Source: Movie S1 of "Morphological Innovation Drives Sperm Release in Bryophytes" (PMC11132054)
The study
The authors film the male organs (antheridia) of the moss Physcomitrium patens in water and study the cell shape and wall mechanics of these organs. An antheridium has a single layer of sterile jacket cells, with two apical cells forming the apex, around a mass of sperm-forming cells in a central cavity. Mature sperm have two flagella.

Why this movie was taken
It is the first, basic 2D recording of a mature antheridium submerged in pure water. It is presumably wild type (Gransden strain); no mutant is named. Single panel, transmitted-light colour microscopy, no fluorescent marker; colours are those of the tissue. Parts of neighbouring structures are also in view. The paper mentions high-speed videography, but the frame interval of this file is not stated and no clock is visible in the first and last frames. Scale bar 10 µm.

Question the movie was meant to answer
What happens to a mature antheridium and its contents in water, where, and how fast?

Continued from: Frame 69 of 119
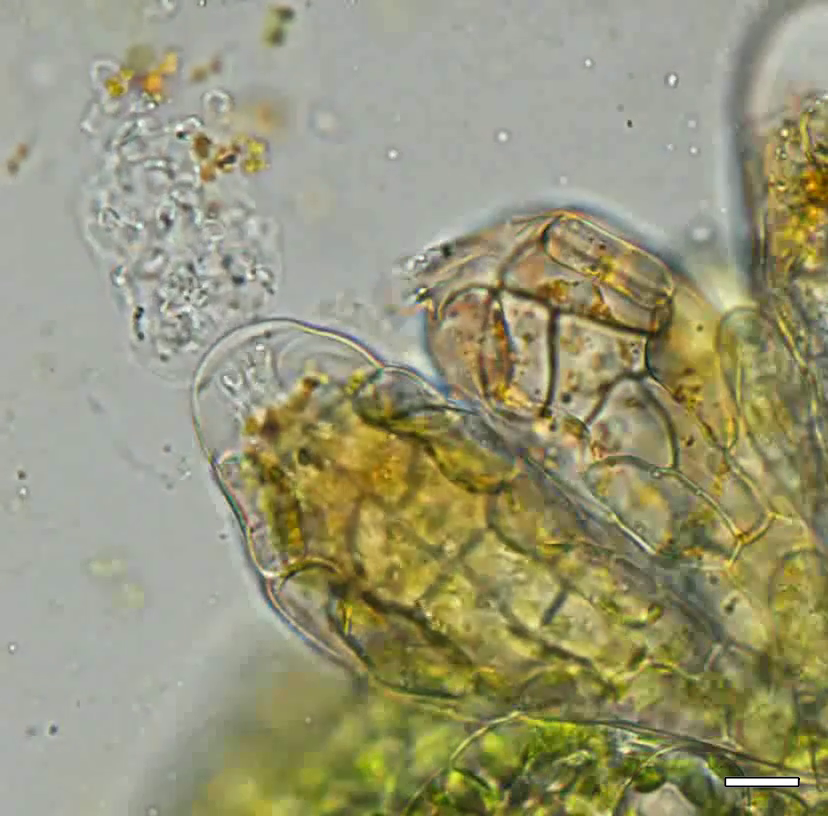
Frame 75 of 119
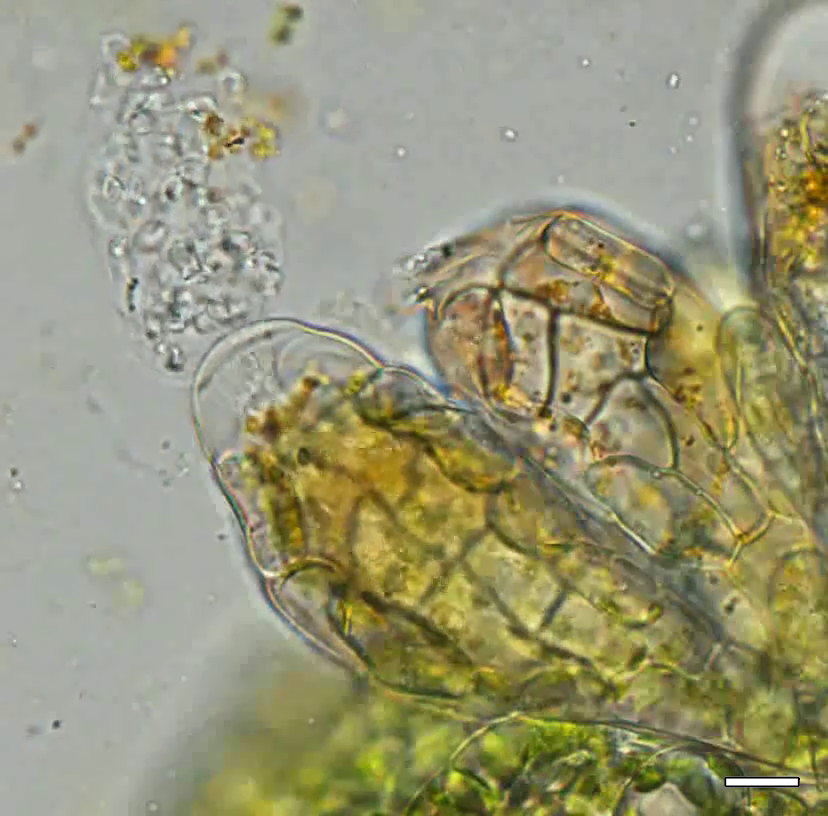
The antheridium is discharging in pulses, and one pulse can now be followed toward the outside. The fan of elongated bodies breaks into a granular patch within a frame, shifts toward the crown and largely clears about two frames later. Over the next frames, rounded bodies and a dark clump crowd the part of the released mass nearest the crown, and new bodies then appear at the edge of the sperm-forming mass. This sequence supports the fan being cargo in transit, probably sperm cells in matrix, rather than folds fixed in the burst cell. Individual bodies cannot be tracked through the breach. Clumps may lodge briefly at a narrow inner opening until swelling behind them pushes them through.

The far end of the cavity is beginning to run empty. Motion in its deepest 12 µm or so falls sharply, and the walls of the jacket cells over it show through more clearly, while contents nearer the tip still stream out.

The released mass lengthens to about 45 µm without widening, its far plastids moving outward by 3–4 µm. Some nearby debris moves almost as far, so a current, perhaps caused by the outflow, contributes. The dome holds, and nothing swims.

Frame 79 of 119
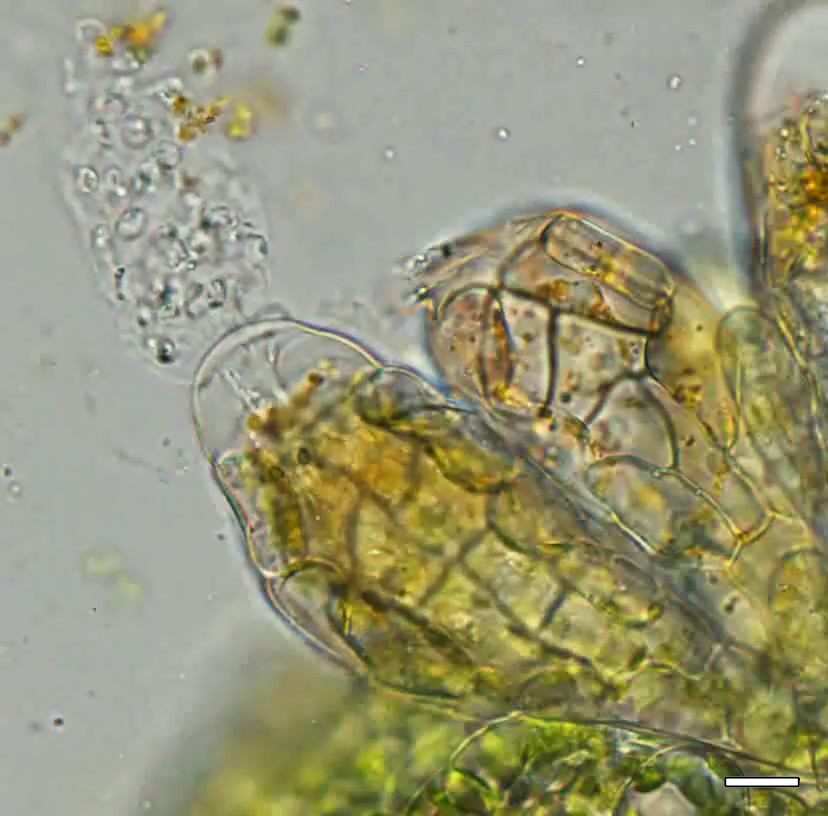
The released mass is now expanding throughout as well as being fed by the antheridium. The farthest plastids move outward by about 4 µm, the dark rod-like pair midway by a little over 2 µm, and the dark body nearest the crown by only about 1.5 µm. A rigid mass pushed from its base would move equally along its length, so the matrix is probably absorbing water and stretching, with a slight bath drift of about 1 µm adding to it. Rounded bodies separate enough to show single outlines 2–4 µm wide, often with one thick edge, as expected of sperm coiled in a membrane. They keep their neighbours, and none swims.

Fewer bodies now lie between the mass and the dome, so supply has probably slackened. Inside the burst cell, scattered beads are replaced by two diverging strands, probably the next delivery. In the cavity, only the two thirds nearest the tip are still streaming. A small bump appears on the outer crown and shifts along it, perhaps emerging material or a wall flap at the breach.

The dome holds. In the second apical cell the last flattened vacuole outline disappears and two plastids stand free in the clear space, so this cell has probably lost its vacuole or collapsed internally, although its partition remains.

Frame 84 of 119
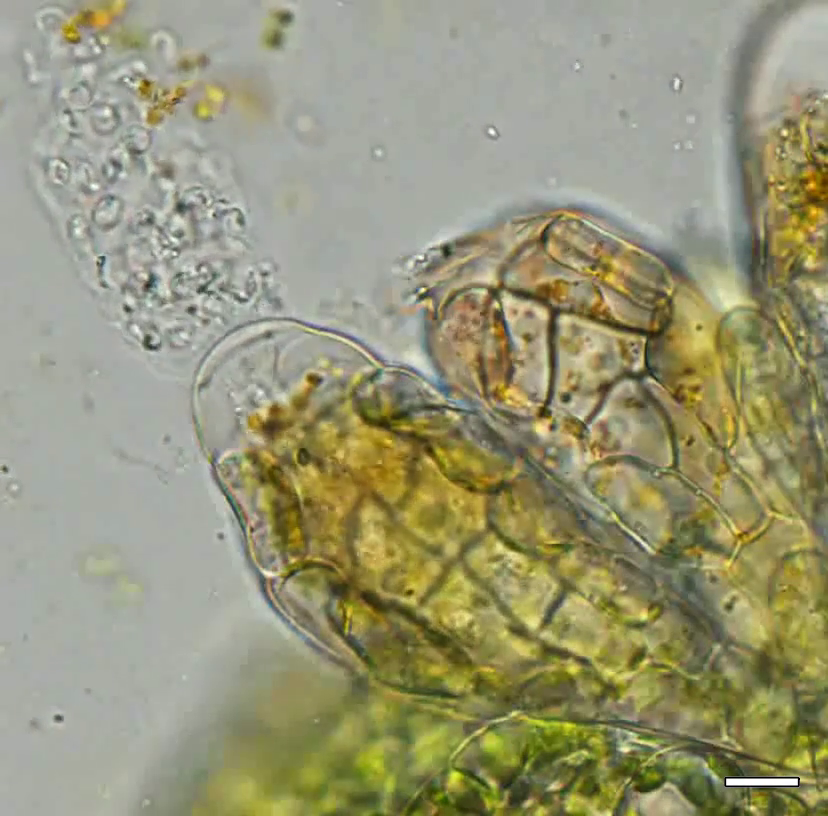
The antheridium resumes brisk delivery, so the slackening noted earlier was only a pause between pulses. Within two frames the two diverging strands inside the burst cell give way to a granular clump, then to a narrow column of small bodies reaching the crown. A body appears outside the crest of the dome in line with this stream, and over the next frames several more crowd the base of the released mass. The bump on the crown was therefore probably emerging material rather than a wall flap, which places the likely exit at the crest, though no gap is resolved. In the cavity, the remaining moving contents, now within about 35 µm of the burst cell, head tipward at about 0.8 µm per frame.

The bodies near the crown now move outward by about 3 µm, and the farthest plastids by 5 µm. Loose debris nearby moves by 1–2.5 µm, so new material is probably pushing from behind while the matrix keeps swelling, with some help from drift.

The dome holds, the second apical cell shows only its partition and loose plastids, and the probable sperm still do not swim.

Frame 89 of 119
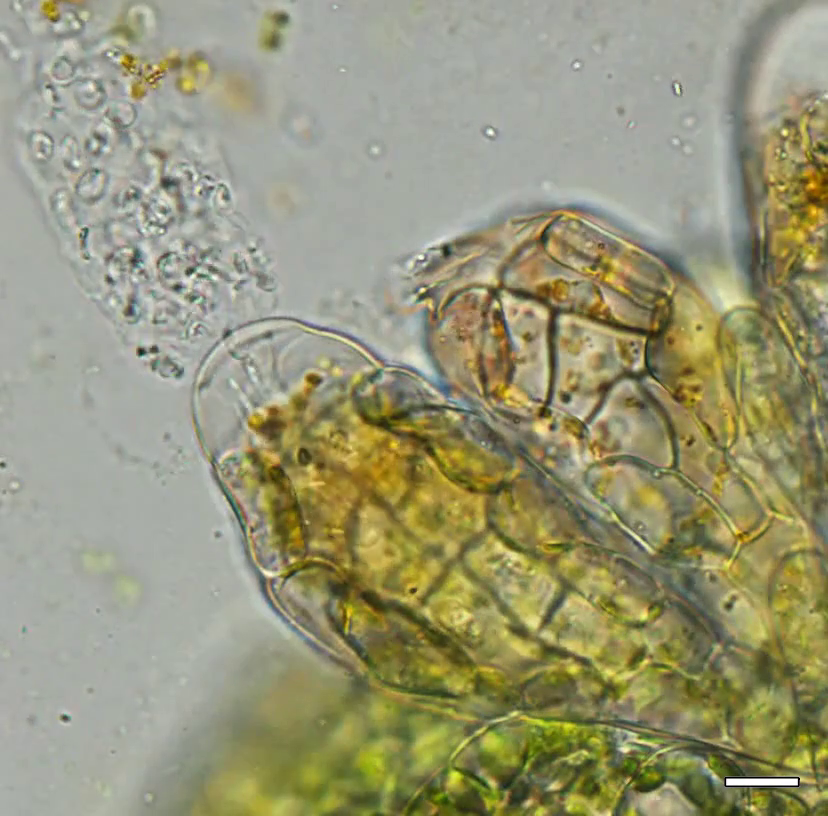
The antheridium discharges another pulse, and this one pushes the released mass outward almost as a block. A granular group inside the burst cell lengthens toward the crown. Within the next frame it largely clears, and a dark clump appears outside the dome's outer shoulder. In that same step the mass makes its largest jump, about 1.4 µm, roughly twice its steps just before and after. Over the whole interval the far plastids, rod-like pair and basal bodies all move by about 4.5 µm, while most loose debris moves much less. Pushing from behind therefore now outweighs the stretching inferred earlier, and the cohesive matrix passes the force along.

The clump lies off the crest, so the earlier placement of the exit there was too precise. The breach may extend along the shoulder or lie outside the focal plane.

Two strands then stretch from the sperm-forming mass to the crown, probably the next delivery, and small bodies appear between crown and mass. The cavity contents still moving now lie within about 30 µm of the burst cell, and deeper parts are still. The dome holds, the second apical cell stays without its vacuole outline, and the probable sperm, many still round, do not swim.

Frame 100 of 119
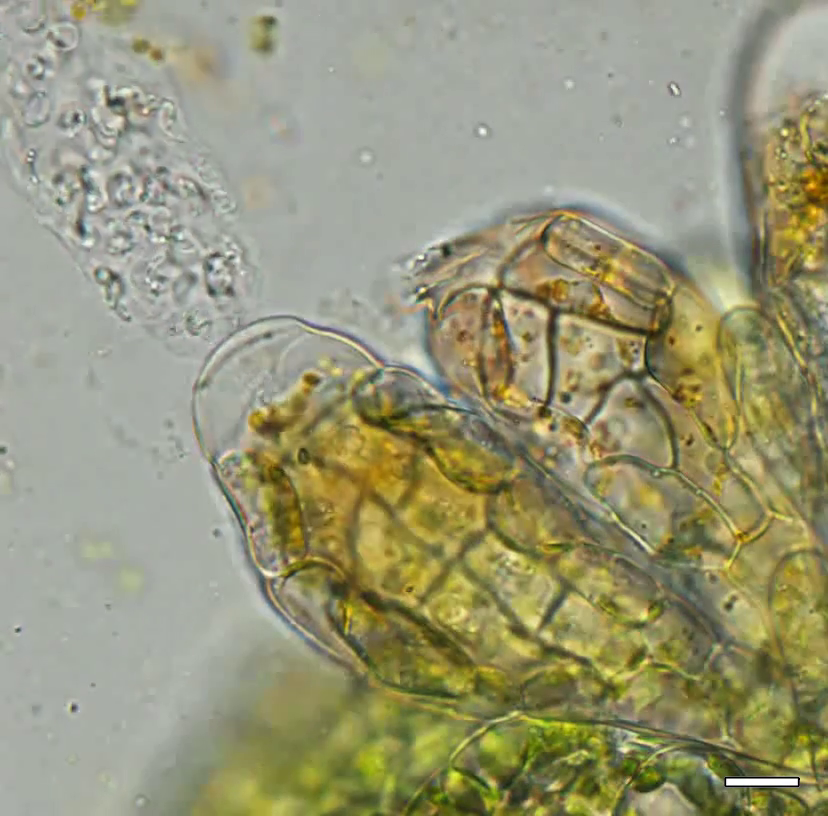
The antheridium keeps discharging in pulses, and the released mass now moves away faster. Its rod-like pair and the older clump at its base both travel about 12.5 µm, so it still moves as a block. Early on it advances just under 1 µm per frame, but over the last few frames about 1.6 µm. Its far end leaves the view. Loose material alongside moves about 3–6 µm and distant debris only about 1 µm, so part of the speed is probably a local current.

Inside the burst cell, two strands thicken into a granular clump that moves to the crown, then a second clump follows. A rounded body about 2.5 µm wide reaches the crown before the cell nearly clears. Outside, a dark, ring-shaped cluster forms near the crest and is carried outward. The supply is shrinking: motion in the cavity retreats to within about 20 µm of the burst cell, and the jacket cell walls over the quiet part stand out as a clear network, so that part has probably emptied.

Behind the dark cluster lies mostly clear, smooth-edged matrix with few bodies. Fast-hydrating matrix may be pushing the mass, or the current may be stretching its link to the tip. The dome holds, and the probable sperm do not swim.

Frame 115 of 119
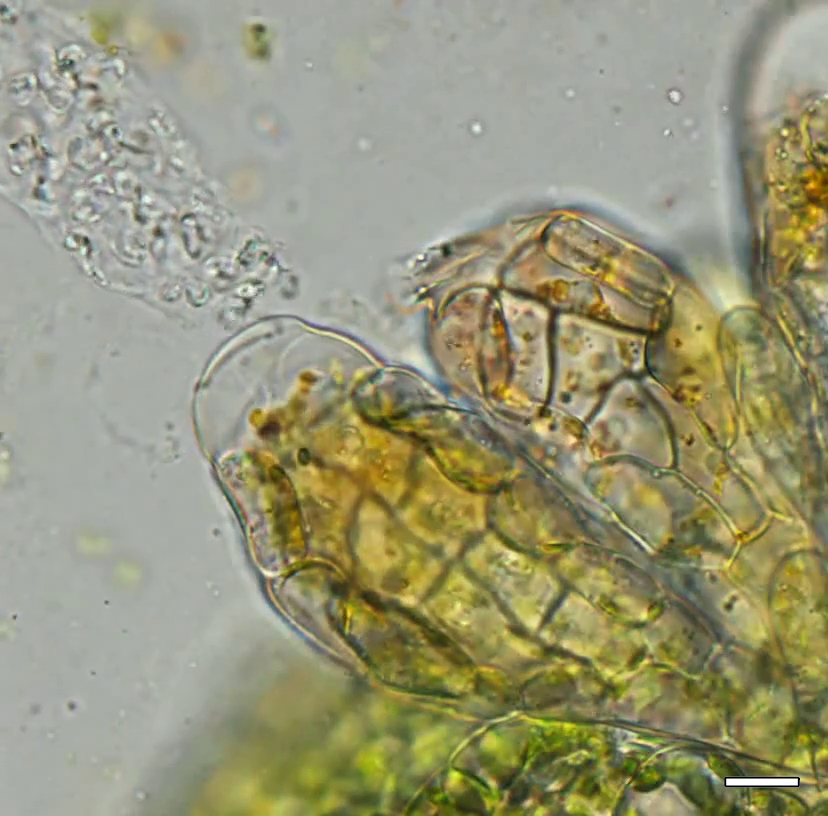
The antheridium's discharge is slowing. The released mass moves about 5 µm in the first three frames, then only about 2–3 µm over the next twelve, so the earlier acceleration was brief. That fits a passing current or swelling pulse better than sustained pressure.

The burst cell still passes material. A beaded strand rises through it, becomes a straight body about 5 µm long, then gives way to faint streaks. Outside, bodies crowd the previously clear matrix near the crown, and by frame 110 their clump includes elongated, rod-like forms. Delivery is weakening mainly because little is left to send: only the last 12–18 µm of the cavity next to the burst cell still stirs, and elsewhere the jacket walls show through without a moving, granular mass. Stalled contents could also lie still, so some may remain.

The newest bodies change arrangement and outline between frames, some look smeared, and fine hair-like lines briefly project from the clump, while older bodies keep their neighbours. This could be the first sperm loosening, perhaps with flagella, but settling cargo or motion blur could look the same. None swims free. The dome keeps its shape, and in the second apical cell only the partition and a few plastids are seen.

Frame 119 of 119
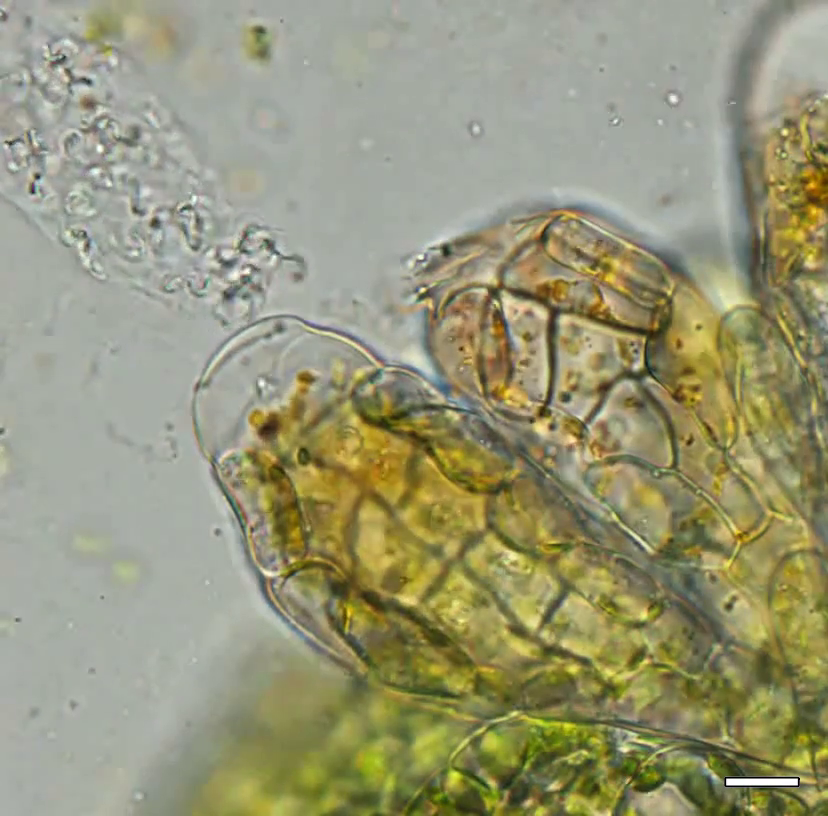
The antheridium has nearly stopped pushing material outward, and its supply is almost spent. The released mass shifts by only about 1 µm or less, while in the last frame a bright body about 2–3 µm across appears beside the edge of the cavity, where only faint streaks lay before. It is probably a late sperm cell or clump entering the burst apical cell.

The bodies nearest the crown keep rearranging, from a loose pair to a compact dark clump to ring-like outlines, while older ones barely change. Because outflow is now weak, this modestly strengthens the case for sperm beginning to move, but fresh cargo still settling remains possible. A fine thread joins a body at the clump's edge; it could be a flagellum or matrix. None swims free.

The movie ends with one openly burst apical cell, a second that has lost its vacuole outline, and a jacket that has kept its shape around a largely emptied cavity, where only the last stretch beside the burst cell still stirs. Bursting took one frame and release more than a hundred, probably driven by swelling in the cavity, but the unknown frame interval hides true speeds.

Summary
A moss antheridium holds its sperm-forming cells in a cavity capped by two apical cells, and here it opens in water in a burst followed by a long outflow. Through frame 6 the organ stays closed with no visible swelling. By frame 7 one apical cell has burst and expelled its plastids and clear contents, its wall has drawn in by 1–2 µm and the jacket has narrowed by about 1 µm, as expected from lost pressure. Cavity contents stir from the next frames on, and by frame 28 a beaded strand links them to the crown. Flow speeds up and deepens until, at about frames 55–72, the whole 55 µm of the cavity streams tipward at roughly 0.6 µm per frame. The cavity then falls still from base to tip, and by frame 119 only its last 12 µm or so moves. Rounded bodies 2–4 µm wide, probably coiled sperm, leave in pulses within a cohesive matrix that lengthens beyond 45 µm. Outflow slows after about frame 103. The dome keeps its shape, the second apical cell loses its vacuole outline between frames 43 and 79 without spilling, and no sperm swims free.

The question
The movie answers much of it. What happens: an apical cell bursts (frames 6–7), then the cavity empties through it. Where: at the tip, out near its crown or outer shoulder. The gap itself, and any opening in the inner wall, is never resolved. How fast: bursting takes no more than one frame interval, whereas release continues for more than 100 frames and is nearly complete at frame 119. Without a frame interval, neither stage has a speed in seconds. The cause is inferred: jet and recoil support stored pressure, as earlier work proposes (PMC5424408), but there is no pressure measurement or control solution. The sperm's identity is strongly supported, because a close-up of released sperm from the same study shows similar coiled bodies in a smooth-edged mass, but it is not proven here.

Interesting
1. Only one apical cell visibly burst. Its neighbour kept its partition but lost its vacuole outline while material streamed past. One cell may be primed to fail, and its empty wall may act as a nozzle. I am sure of the single burst, less so of the neighbour's fate, since tilt could alter its outline. Test: film many organs with membrane and vacuole dyes and map wall stiffness beforehand.

2. The cavity emptied from its base toward the tip while the jacket narrowed by only about 0.3 µm after the burst, so recoil alone cannot have expelled the mass. Water entering the cavity or a swelling matrix probably replaced it. P. patens lacks the fluid-filled basal space that helps expulsion in some mosses, and its sperm matrix has been called hydrophobic (PMC5424408), so a hydrating mucilage is uncertain. I am confident of the emptying and the mass's cohesion, less of the drive. Test: vary osmolarity, stain or digest polysaccharides and track beads.

3. The newest bodies near the crown rearranged late (frames 106–119), with fine threads, while older ones barely changed. In the same study's close-up movie, released sperm are described as turning within the sperm mass, so this may be the start of motility, but settling or blur could explain it. Confidence is low. Test: high-speed imaging with labelled flagella and nuclei, comparing sperm by time of exit.

